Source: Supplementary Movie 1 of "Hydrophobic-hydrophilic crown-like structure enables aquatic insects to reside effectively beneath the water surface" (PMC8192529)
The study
The authors study larvae of the meniscus midge Dixa longistyla (Diptera: Dixidae), which live just under the water surface with the ventral side facing it. They examine the structure and wettability of five crown-like structures on the ventral side of the hind segments, and test what these do.

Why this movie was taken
It is part of the basic description of the animal and its crowns. A living larva is filmed in water by light imaging, with no treatment described and no fluorescent marker; colours and bright areas are ordinary light. The movie is described as time-lapse, with side and/or top views: the first frame is a side view of the larva near the water line, the last a top-view close-up of crowns. The body also bears a terminal complex at its hind end. The legend says only 'Dixidae larva'; the species is inferred from the text. Frame interval, real duration and scale are not stated, and many frames are repeats.

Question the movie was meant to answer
How are the larva's body and its crown-like structures positioned relative to the water surface, and what do the crowns look like there?

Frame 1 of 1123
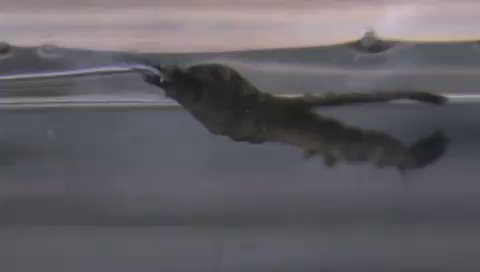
The larva lies at the air-water boundary, with its slender body held at the surface film. The thick, dark part of the trunk reaches the water line, where the surface seems to bend around its bristled end, while a thinner segmented portion slopes down into the water. A second dark arm leaves the trunk along the water line and ends in a dark tip like that of the submerged part. It is most likely the larva's own reflection in the underside of the surface, although a U-shaped bend, common in dixid larvae, cannot be excluded from one frame.

Meniscus midge larvae generally feed with mouth brushes on particles at the film and breathe air through spiracles near the hind end. Staying there requires cuticle that controls wetting: water-repellent areas stay dry and draw support from surface tension, while wettable areas stay submerged. The five crowns, probably rings of fine cuticular outgrowths, are candidates for such repellent contacts. The movie asks where they sit relative to the surface and what they look like there.

For now, the submerged front carries small projections on its lower edge, probably prolegs, and ends in an upturned, dark, tufted tip, probably the head. No crown is clearly resolved at the surface yet, and a single frame cannot show movement.

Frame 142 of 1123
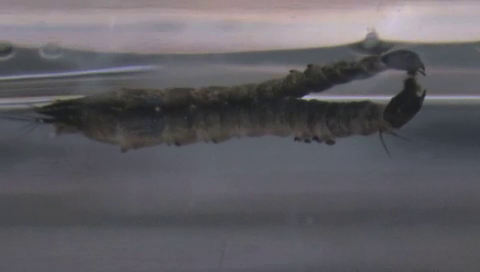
The larva turns along the surface, bringing a body that lay obliquely to our view round to nearly broadside under the film. Its visible length grows by about a quarter while the bubbles at the surface stay put, so the change is probably mostly a turn in the plane of the surface; the initial tail-up slant is then at least partly perspective, though some bending cannot be excluded. The bristled tail end settles beside the water line and the dark head rises toward it. The upper arm matches the body's bumps and head, and the two mouth ends nearly meet, which confirms that this arm is the larva's reflection in the underside of the surface.

The upturned tufted tip is therefore the head, with antenna-like processes, and the long-bristled opposite end is the terminal complex. The clustered projections behind the head are probably prolegs. They point away from the film, as they do in another side view from the same study, where paired dark-tipped prolegs and three dark plates lie on the face opposite the film. That would make the film-facing side dorsal by ordinary fly anatomy, in tension with the stated ventral-up posture. Small bright points, roughly one per segment, now lie along the seam where body and image meet. They could be crowns at the film, but no rim is resolved.

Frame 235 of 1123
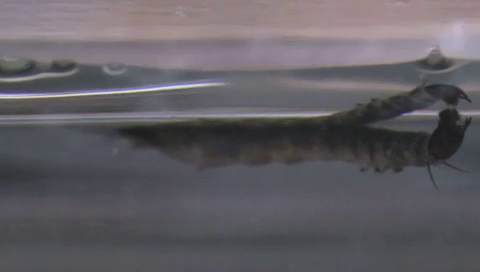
The larva stays attached to the film while its body axis turns, swinging the tail out of the plane of focus. Tail and head draw closer together in the view by about a tenth, and the hind end with its bristles blurs while the front stays sharper; this fits the same turn carried on past broadside better than a real shortening, though some contraction is possible. Most of the apparent travel is shared with the bubbles, so it is probably a camera shift rather than swimming.

The mouth end continues to meet its mirror image, so the mouthparts remain at or very near the surface. That would suit surface feeding, but no brush beats are resolved. The hind trunk still lies level against the film while the front trunk hangs lower and the head curves up, as expected if support is concentrated in the crown-bearing segments.

The bright points fade in this view, leaving crown contact undecided. The prolegs still point down, so throughout the turn the face opposite them stays against the film.

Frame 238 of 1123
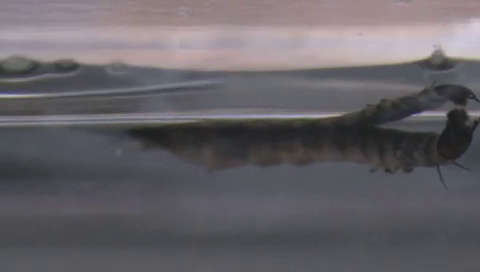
The larva slips slightly head-first along the film while holding its posture. Head, prolegs and tail all advance by about the same amount, with no visible bend or contraction travelling down the trunk, whereas the surface bubbles shift only about a third as far. That makes passive drift or a gentle glide on a moving film more likely than swimming, which in dixid larvae is usually driven by strong U-shaped flexing. Parallax from a camera shift could still explain the difference, because bubbles and larva may lie at different depths. The glint near the meniscus dims at the same step, so a surface ripple or a change of viewing angle is plausible.

The mouth end stays against its mirror image and the hind trunk stays level under the film, so contact survives this small displacement. That fits support by surface tension, but no brush beat or crown rim is resolved, so neither feeding nor crown contact is shown.

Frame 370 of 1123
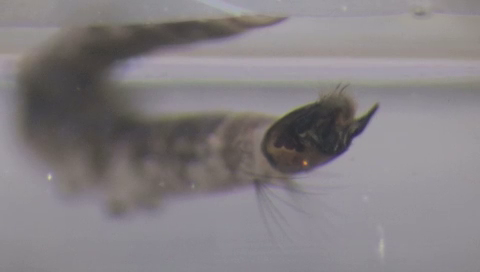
The larva withdraws its mouth end from the film and glides backward, tail first, at the same time. In this closer view, a new shot, the mouth tuft first nearly meets its reflected image. Head, neck and rear trunk then shift tailward together by a little under half a head length, while the water line and suspended specks stay fixed, so this is movement of the animal rather than of the camera. The near-equal shift along the body argues against contraction; a glide or turn on the film is likelier, and what drives it is not resolved. Meanwhile the head tips forward by nearly 50 degrees and rolls slightly, the reflection leaves view, and the dark mouthparts turn toward us. The neck must bend for this, because the trunk behind it keeps its angle. The glide stops first, the head finishes lowering a little later, and the new pose holds. Ending a feeding bout, grooming or backing away could each explain it, but no brush strokes or swallowing are resolved.

The dense tuft probably includes the feeding brushes, and the fan of long bristles behind the head probably belongs to the thorax. The banded arm diverging from the blurred rear trunk is most likely the reflection.

The trunk keeps its depth with the mouth withdrawn, so support does not appear to depend on the mouth touching the film. The hind trunk is too blurred to show crowns.

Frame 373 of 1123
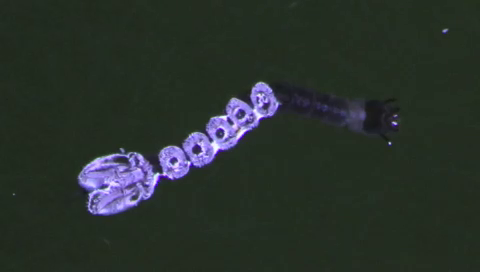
The larva presents five crowns in a single row along its hind trunk, facing up toward the water surface. The movie has cut to a view from above, so the new pose is not a movement, and the larva holds still after the cut. Each crown is a bright, fringed ring around a mostly dark centre, and the broad two-lobed terminal complex is equally bright, while the front trunk and head stay dark apart from glints at the mouth.

The likeliest reading is that crowns and tail sit at the film with their hairs out of the water, where dry hairs scatter light, while the front lies wet below. Another film from the same study, in similar top view and lighting, supports this: when a larva is pushed under, its crowns turn nearly as dark as the front trunk, keeping only thin rings or small bright patches, and they light up again on regaining the surface. The dark centres may be bare or wetted cuticle.

This supports the earlier idea that support is concentrated in the crown-bearing segments. The crowns face up whereas the prolegs pointed down in side view, so crowns and prolegs lie on opposite faces of the trunk; 'ventral' for the crown face is hard to reconcile with that.

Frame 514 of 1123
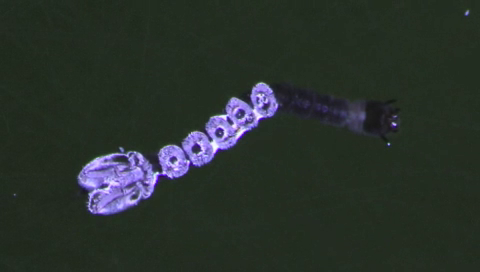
The larva rests at the film, keeping its crowns and terminal complex exposed with no visible adjustment. All five rings keep their bright, fringed rims and mostly dark centres, and the bend just in front of the foremost crown persists, so no swimming flex occurs. A speck beyond the head drifts away by about one crown's width, slowly and then faster, while the hind body stays put. Local water or surface flow probably carries it, but it moves away from the mouth and so is no evidence of a feeding current. The mouth glints change slightly, which may mean small mouthpart movements, but no brush stroke is resolved.

The crowns keep the same bright area throughout, so the hairs are not wetting over this interval, as expected if water-repellent cuticle holds a stable contact line. Simple lighting of submerged hairs is an unlikely alternative, because crowns pushed under in another film of this study darken. Bright strips joining some crowns along one flank are equally stable; they may be curved menisci or trapped air between neighbouring contacts. Passive surface tension could maintain this posture with little muscular work, but that is not tested here.

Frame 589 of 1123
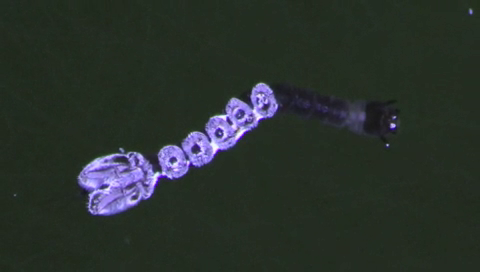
The larva holds its place at the film: the five crowns, terminal complex and bend ahead of the foremost crown keep their positions and outlines. The fringed rims, dark centres and bright flank strips also persist, extending the evidence for a stable contact line with the hairs out of the water.

The free end is slightly less still. The mouth glints change shape, and the bright bead at the tip of one antenna-like process shifts a little and briefly swells as the mouth glints shrink, so small head or mouthpart movements, or ripples of the film there, are likely; no brush stroke is resolved. The bead may mark where that tip touches the film. The speck beyond the head first moves a little farther off, then turns back and ends close to where it began, so the water there seems to circulate or sway weakly. Feeding brushes could stir it, but air movement could do the same, so feeding remains unproven.

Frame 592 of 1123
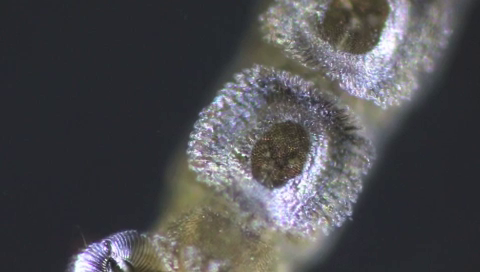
The larva's crowns now show their build: each is a collar of dense, short, radiating hairs around an oval central patch. The movie has cut to a closer view, so this is new detail rather than a response, and the crowns hold still after the cut. Individual hairs make up the fringed rim, which supports the earlier guess of fine cuticular outgrowths. The dark centre is finely stippled, so my suggestion of bare cuticle looks too simple; it probably carries minute bumps or hairs.

The collar glitters while the centre and the translucent cuticle between crowns stay dull. Dry, water-repellent hairs with air among them, beside more wettable cuticle, could produce this contrast. In another film from the same study, hairs of a crown that had been pushed under are dark and branched, and turn glittering one after another as they regain the surface, so the glitter here probably marks hairs out of the water; oblique light may add to it. Whether the centre is wet is not shown directly. The bright flank strips are not evident here, perhaps because of the lighting. The finely ribbed structure behind is probably part of the terminal complex, making the complete crown the hindmost.

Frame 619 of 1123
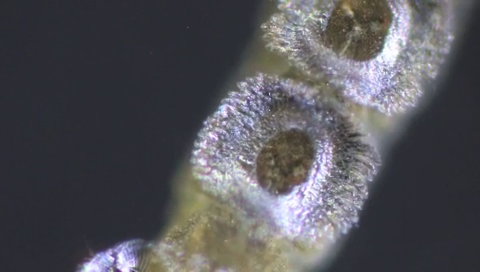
The larva keeps its hind trunk still, with no bend or contraction. Both crowns and the terminal complex shift together by a small amount, as expected from passive drift or a moving camera.

The focal plane also seems to have moved, probably deeper, which adds information about crown relief. The fine stippling of the central patch and the ribs of the terminal complex soften, while outer collar hairs separate more clearly and pale blotches beneath the centre stand out. The centre therefore probably sits higher, nearer the film, with the outer hairs sloping down around the rounded trunk; a slight body tilt could contribute. The blotches and the pale strands in the neighbouring crown are probably internal tissue, such as muscle, fat body or tracheae, seen through the cuticle.

That refines my reading of the dark centre: it is a finely textured but translucent window. Little scattering there would suit a wetted patch inside an air-holding collar, but clear dry cuticle remains possible. The collar's glitter persists, so no wetting is evident.

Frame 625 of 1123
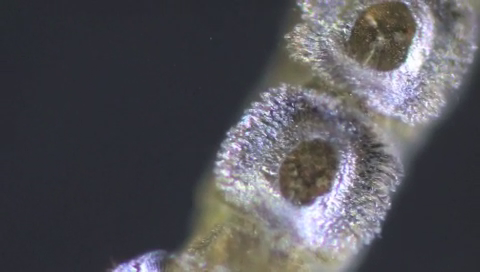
The larva holds its hind trunk still, and the crowns and terminal complex keep their spacing, angle and outlines, with no flex or contraction between segments. They shift together, most of it early and then nearly stopping. An isolated speck well clear of the body moves by about the same amount in the same direction. A camera or stage shift, or the whole film carrying larva and particle together, therefore fits better than swimming or the larva drifting alone.

The hairs also keep their arrangement through the shift: the collars still glitter, the darker, separated hairs on one flank of the complete crown stay splayed, and the central patches stay dull and translucent. No wetting front or collapse of the hairs appears. That is compatible with a stable air-holding collar around a wettable window, but it is a weak test, because the larva may not have moved relative to the water at all.

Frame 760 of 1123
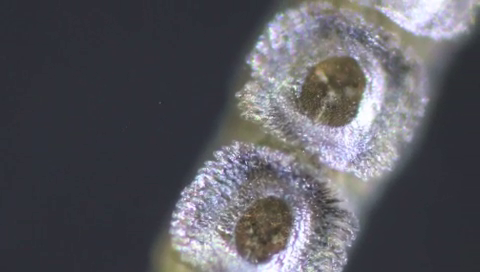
The larva keeps its hind trunk still, while focus moves through the crowns and back, and then the view travels forward along the body. Midway, the stippling of the hindmost crown's central patch sharpens as its outer flank hairs blur; later the hairs sharpen and pale internal blotches replace the stippling. This reversal strengthens the earlier inference that patch and outer hairs lie at different depths, and makes wetting or drying an unlikely cause of these changes. Which lies nearer the film still rests on the rounded trunk and the blotches lying under the cuticle.

The later shift, slow then fast, carries crowns and an isolated speck by about the same amount, so a camera or stage pan is likelier than locomotion. It brings the next crown fully into view with the same plan: a glittering hair collar around a translucent, finely and evenly stippled window, with a pale branched strand, perhaps trachea or muscle, beneath. The plan therefore repeats between segments, as expected for multiple supports along the film. Neither collar visibly wets or collapses.

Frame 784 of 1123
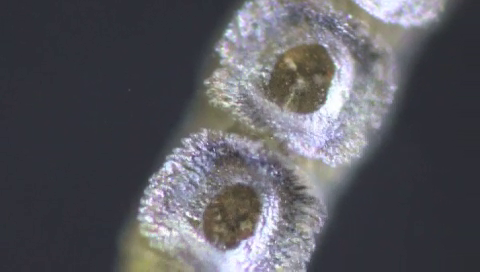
The larva keeps its hind trunk still: the spacing and angle between neighbouring crowns do not change, and the translucent cuticle between them neither shortens nor folds. Both crowns and an isolated speck off the body move together by nearly the same amount, drifting slowly, almost pausing, then jumping at the end. As before, a camera or stage shift, or the whole film carrying both, fits better than locomotion.

The collars keep their glitter, and the dark splayed hairs on one flank stay separated, so no wetting or clumping is evident. The fine stippling of the windows softens slightly at the final jump, probably from motion blur. In both crowns the brightest arc lies on the same side of the window and stays there. This suggests similarly sloped collars catching directional light, so uneven brightness around one collar should not be read as uneven air holding. Air trapped among the hairs remains plausible but not demonstrated.

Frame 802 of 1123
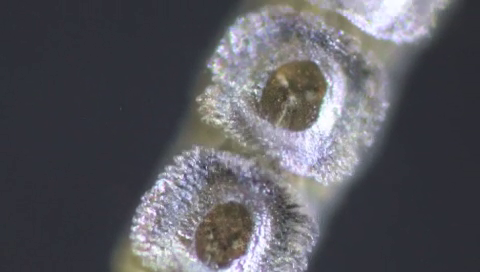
The larva keeps its hind trunk at rest: neighbouring crowns hold their spacing and angle, and the cuticle between them neither folds nor shortens. Beneath the translucent windows, the pale branched strand and blotches keep their places relative to the surrounding collars, so no muscle contraction or gut movement is evident there either.

The crowns and an isolated speck off the body move together: a little one way, an almost complete pause, then a larger, faster shift largely back the other way. This reversal argues further against steady locomotion, and fits hand-steered framing or a weak sway of the film carrying both. The shift brings more of the next collar into view; it glitters like the others, but its centre stays hidden.

The hairs neither clump nor darken through the jump. That remains compatible with air-holding collars, but if only the camera moved, the contact line was not tested.

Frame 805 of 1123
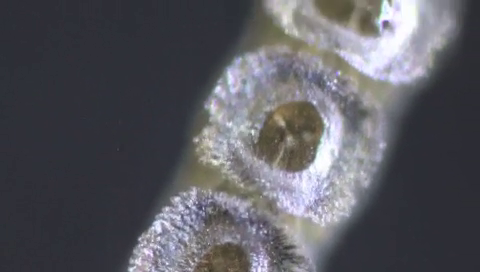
The larva keeps its hind trunk still, and the move to the next crown forward is a shift of view. All the crowns and the isolated speck jump together by almost the same amount and then nearly stop, while crown spacing and the cuticle folds between segments hold. A camera or stage pan is therefore likelier than locomotion.

The forward crown now reveals part of its centre, hidden until now: a translucent window inside a pale collar, with its brightest arc on the same side as in its neighbours. This extends the repeated plan to a third crown. A pale strand crosses this window too, so the tissue beneath may also repeat by segment, as tracheae or muscles would.

This collar is brighter and less resolved, probably because it lies out of focus or tilts more toward the light. Its intense glint, with a small dark spot, could mark a curved meniscus or trapped air, but specular cuticle would look similar. No collar visibly wets.

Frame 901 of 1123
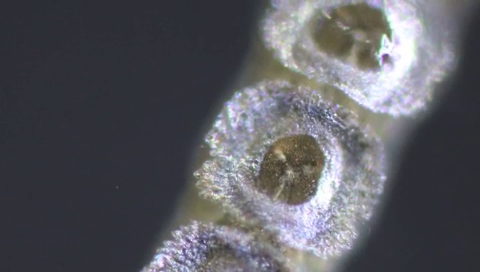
The larva keeps its hind trunk at rest while the forward crown comes more fully into view. All three crowns hold their spacing, and an isolated speck shifts with them by a similar amount, slowly, then faster, then almost stopping, so a view shift again fits better than locomotion.

Focus adds a detail of crown shape. In the middle crown, stippling sharpens first toward the hind edge of the window, then across its forward part, where fine dots line up in rows; the forward part later blurs and clears again while the hind part stays better resolved. The window is therefore probably tilted or gently domed. Its regular texture suggests an array of minute cuticular outgrowths, which could influence wetting.

The forward window now shows pale internal blotches and curved glints at its front margin, but no clear stippling, so it probably lies at another depth. Its intense glint stays fixed to the same edge, compatible with a stable meniscus or specular cuticle. No collar visibly wets.

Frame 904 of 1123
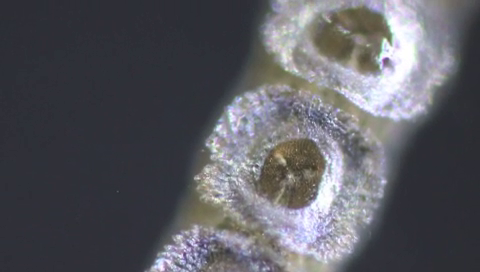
The larva stays at rest. Its three crowns keep their spacing and the cuticle between them does not fold, while all of them and the isolated speck make the same small shift, faster at the end, so the view has probably moved rather than the animal.

In the middle crown, the fine dots toward the front of the window now resolve a little better as regular, closely spaced rows, while the hairs of the collar just ahead soften slightly. A small focus change would explain both, and fits the tilted or domed window inferred earlier. The ordered rows strengthen the case for a patterned cuticle, probably minute outgrowths, rather than debris, though their effect on wetting is not shown.

The pale strands beneath the window keep their places, so no contraction is evident. The forward crown's glint stays on the same edge and no collar wets or collapses, but this short interval barely tests the contact line.

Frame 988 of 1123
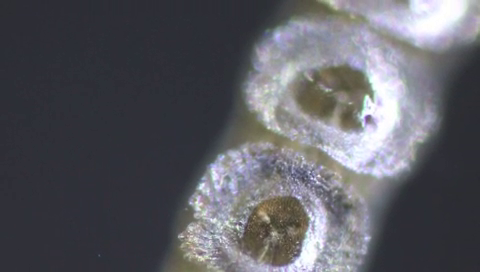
The larva keeps its hind trunk at rest. The distance and angle between the middle and forward crowns do not change, the cuticle between them does not fold, and the pale strands under both windows stay put, so no contraction is evident. The crowns and the isolated speck travel together, slowly at first, then almost stop, then move faster, which again fits a view moved toward the head better than locomotion. The speck gains slightly on the body, even while the crowns are nearly stationary, so it is probably a loose particle carried by weak water or film movement past a larva that holds its place.

The hindmost crown leaves view and the hind edge of a fourth collar appears, extending the repeated pattern. Brightness and blur increase from crown to crown toward the head, probably because the trunk tilts or curves relative to the light and focal plane; a real difference in hair density or trapped air cannot be excluded. The forward crown's glint stays on the same edge, and no collar visibly wets.

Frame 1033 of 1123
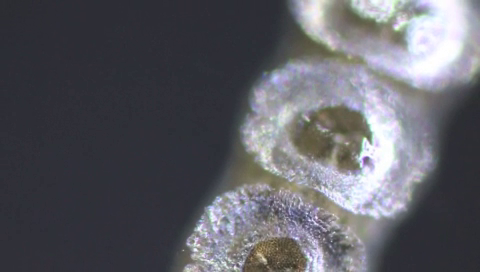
The larva keeps its hind trunk at rest while the fourth crown comes further into view. All three visible crowns shift by nearly the same amount, quickly at first, then pausing, then slowly resuming, and the cuticle between them does not fold, so a moved view again fits better than locomotion.

The fourth crown has the same collar around a dark window, but bright, irregular patches break up that window, and a rounded glint sits on its brighter side. Together with the smaller glints in the forward crown and their absence in the middle one, this suggests that reflection from the windows increases toward the head. Curved water surfaces or trapped air at the window edge could cause this, but a tilted, shiny cuticle would too.

In the middle crown, the window's dots sharpen into a regular, closely packed array, probably through refocusing, which strengthens the case for patterned cuticle. The forward crown's glint and its dark spot keep their place, and no collar visibly wets.

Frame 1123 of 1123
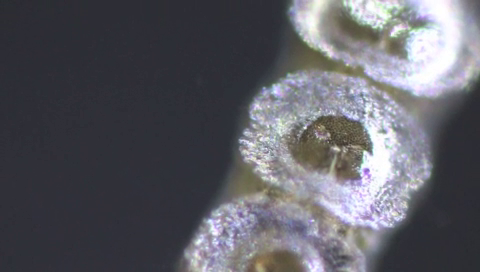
The larva keeps its hind trunk at rest to the end. The crowns keep their arrangement apart from a small, nearly shared shift that a moved view would explain, and no fold or contraction appears between them.

Refocusing reveals that the forward crown's window is also stippled, which corrects my suggestion that it might lack this texture. Regular dots resolve first toward its hind flank, then across its forward part as the hind part softens, so this window too is probably tilted or domed. The crown behind loses its stippling meanwhile, as expected if successive crowns lie at different depths along a sloping or curved trunk. Patterned cuticle within a hairy collar is therefore a repeated design.

The fourth crown's bright patches persist as its collar hairs sharpen, so blur alone does not explain them; trapped air, a curved water surface or shiny cuticle remain possible. No collar visibly wets, but air holding and support at the film remain inferred.

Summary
The larva hangs just under the water surface and seems to use its hind trunk as a float. Dense hair collars on its segments sit at the film, probably with their hairs out of the water, so surface tension can carry the body with little muscular work, leaving the head free to move. By frame 142 the larva has turned along the surface from an oblique pose (frame 1) to nearly broadside, its mouth almost meeting its own reflection, and the turn continues by frame 235. By frame 370, in a new shot, it has lowered its head and slid tailward by a little under half a head length. The trunk keeps its depth, so support does not seem to need mouth contact. From above (373–589), five crowns and the terminal complex stay bright and steady, with only small changes at the mouth and an antenna-like process. Close views (592–1123) show collars of radiating hairs around stippled, translucent windows. Shared shifts there probably come from the camera. No collar visibly wets, and neither swimming flexes nor feeding strokes are resolved. Frames give order only, because the real interval is unknown.

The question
The movie answers this mostly. Appearance is clear: frame 373 shows five fringed rings in one row along the hind trunk, in front of a two-lobed terminal complex, and frames 625, 805 and 1123 resolve hairs and windows. Body position is fairly clear: frames 1 and 142–238 place the larva beneath the film, with the hind trunk level and the front hanging lower. Frame 373 shows the crowns facing up toward the surface. No side view here resolves a crown touching the film, but the brightness of the collars is good indirect evidence: in another film of the study, crowns pushed under go dark except for thin rings or small patches, and brighten again when they regain the surface. Wettability and supporting force are not tested in this movie.

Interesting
First, the crown windows carry regular, closely packed dots (frames 904, 1033, 1123). These are probably minute cuticular outgrowths that could tune wetting or anchor water inside the collar. I am fairly sure of the pattern, unsure of its role. Electron microscopy and microdroplets placed on window and collar would test it.

Second, window reflections differ between crowns: bright patches fill the foremost centre at 373 and the most forward visible one at 1033–1123, while others stay dark. Some windows may hold curved water or air. Submerged crowns in the other film also differ, with bright patches left in two of the five windows, probably trapped air. Confidence is low to moderate, since tilt could contribute. Rotating the light, or interferometry of the surface while the trunk is raised and lowered, would help.

Third, the prolegs point down (142–238), whereas the crowns face up (373). A separate side view from the study shows paired prolegs and dark plates on the face away from the film too, so crowns and prolegs most likely lie on opposite faces, and calling the crown face ventral is puzzling. Confidence is moderate. Dissection to locate the nerve cord would settle it.

